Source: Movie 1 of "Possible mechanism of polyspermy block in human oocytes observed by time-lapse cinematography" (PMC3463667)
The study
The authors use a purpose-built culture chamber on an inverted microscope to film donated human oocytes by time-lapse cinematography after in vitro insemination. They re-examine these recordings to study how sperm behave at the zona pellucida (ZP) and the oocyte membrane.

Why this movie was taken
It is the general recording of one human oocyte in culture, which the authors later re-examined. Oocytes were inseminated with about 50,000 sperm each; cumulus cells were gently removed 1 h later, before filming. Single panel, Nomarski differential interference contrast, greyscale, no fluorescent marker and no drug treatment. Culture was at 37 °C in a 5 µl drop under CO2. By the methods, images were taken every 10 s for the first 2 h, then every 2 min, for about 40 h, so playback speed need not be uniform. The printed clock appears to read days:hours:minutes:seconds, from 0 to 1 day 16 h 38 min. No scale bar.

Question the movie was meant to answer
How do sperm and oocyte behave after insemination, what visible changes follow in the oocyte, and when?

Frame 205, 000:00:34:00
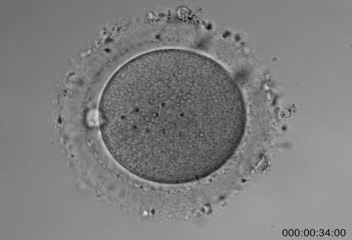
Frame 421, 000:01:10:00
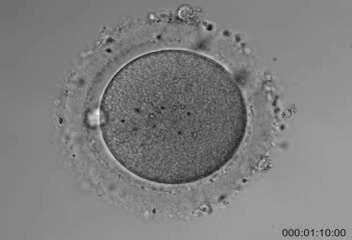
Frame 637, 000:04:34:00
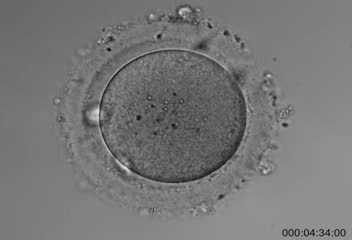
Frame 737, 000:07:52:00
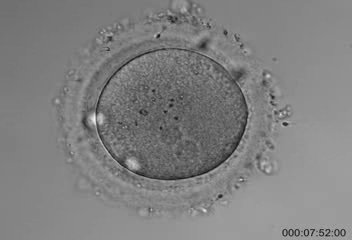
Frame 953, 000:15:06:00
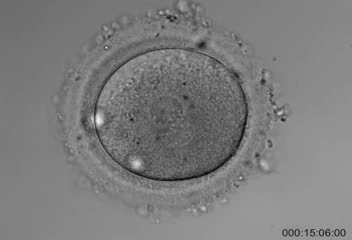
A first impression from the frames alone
A transient clear bulge forms about two hours after sperm contact, after the presumed second polar body, and vanishes quickly. Seen: a broad pale swelling is present at 2:51 and gone at 4:34; the notes date it to about 2:33 to 4:16 with a rapid end. Its centre looks offset from the earlier contact streak by roughly 15 to 20 µm. Inference: a fertilization cone over decondensing sperm chromatin, with the offset suggesting that the chromatin or the cortex moved. It could instead be a second, failed polar-body-like protrusion or a cortical contraction.

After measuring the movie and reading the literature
Brief clear bulge marks human sperm entry region
In one filmed human egg, about two hours after a sperm attached, a clear bulge grew near that spot for about 100 minutes and vanished within about 12 minutes; it is very probably the fertilization cone that the authors already cite this movie for.

What this movie cannot test comes first: there is no DNA or actin label, no depth, no unfertilized control, and only one egg filmed late enough. The cause of the bulge is therefore inferred.

When a sperm fuses with an egg, its packed DNA can raise a clear, organelle-poor mound on the surface, the fertilization cone. The first reader saw such a swelling and was unsure what it was.

The swelling is there, in one egg of one. In 18 of 18 sampled frames it is brighter than anything in the tested sectors during 177 earlier frames, while far sectors stay flat. It starts at clock 2:21, peaks near 3:15, and is gone by 4:16. It is about 25 pixels wide, near 20 um if the egg is 115 um across. It shows as a clear cap at the rim, with little outward bump. Drift and splicing do not explain it.

The order of events fits fertilization. The leading sperm touches the membrane at about 31 min, at the lower right rim; movie 2 circles the same sperm. The presumed second polar body appears at 2:03, about 45 degrees from the swelling, and stays. The swelling starts about 18 min later, never pinches off, and collapses. Two pronuclei are seen from about 5:50, one nearer the former swelling and one nearer the polar body, but these positions were read by eye and not tracked from the bulge. A failed polar body or a bleb is less likely, not excluded.

The offset is real in this plane: about 20 degrees at first, shrinking as the bulge's centre shifts about 7 degrees towards the contact. Rotation before frame 550 is only about 3.5 degrees. Against an independent shift, the second polar body's rim signal moves the same way at half the rate, though its inner signal does not and the first polar body stays still. A broad dome or slanted entry could also give the offset.

The authors name the fertilization cone and cite this movie for it, without time or place; none of their figures reaches that time. A primate study notes rare, transient human cones, and none in macaque or baboon. In mouse, cones form over sperm chromatin, resemble an abortive polar body and regress, flattening as the male pronucleus moves in. The other movies end too early to test repetition. The bulge is known and already named; only its timing and offset in one egg are left, and two older human papers that might report them were not open to me.

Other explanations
1) Failed polar-body-like protrusion over maternal chromatin, about 5%. For: same clear-cap look. Against: a persistent presumed second polar body already formed 45 deg away, two pronuclei follow, and the bulge is on the sperm side. No DNA label, so not excluded. Mouse cones are themselves called abortive polar bodies. 2) Non-specific cortical contraction or bleb, about 6%. For: rapid end. Against: one site, about 100 min of growth, far control sectors at most 1.8 grey levels. Not excluded without an unfertilized activated egg. 3) Artefact, under 1%: 18 of 18 frames above the pre-event maximum, even clock, zona drift under 1 px. For the OFFSET only: in-plane rotation of the outer cytoplasm sums to about 3.5 deg from frame 190 to 550, too little for 20 deg; after 550 the correlation is too poor to tell. A broad dome in one focal plane, slanted sperm entry, out-of-plane turning and shared cortical motion all remain open.

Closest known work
Nearest: PMC3463667 (source, opened in full): names the fertilization cone and cites this movie; left over are its timing, size and offset in this egg. PMC6814755 (passages opened): human zygotes reportedly assemble transient cones a few hours after IVF or ICSI, at very low frequency, unlike macaque and baboon; same structure, no cone-to-contact distance in the passages read. Its reference list includes Payne 1997 and Mio & Maeda 2008, which I did not open and which may already give timings or position. PMC2746308 (passages opened): mouse cone as an abortive polar body over sperm chromatin; same course, DNA labelled, other species. PMC7864974 (passages opened): mouse male pronucleus forms in the cone and moves in as it flattens; same sequence, labelled, other species.

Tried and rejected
Area by threshold on the base-subtracted image was contaminated by the rim when the oocyte shifted and was not used. The free threshold centroid in a check picks up noise (spans reaching 158 and 201), so the angular centroid of a check is preferred. An outward bump of the egg outline was not found: the rim minimum moved only 1-3 px and a similar shift occurs away from the bulge. Shared motion was tested with both polar bodies: the second polar body's rim signal moves the same way as the bulge at about half the rate, its inner signal the other way, and the first does not move, so independent drift of the bulge is not established. Rotation after frame 550 could not be measured (correlation about 0.3-0.6). A link between bulge and male pronucleus could not be tracked through the gap between collapse (4:16) and first visible pronuclei (about 5:50).

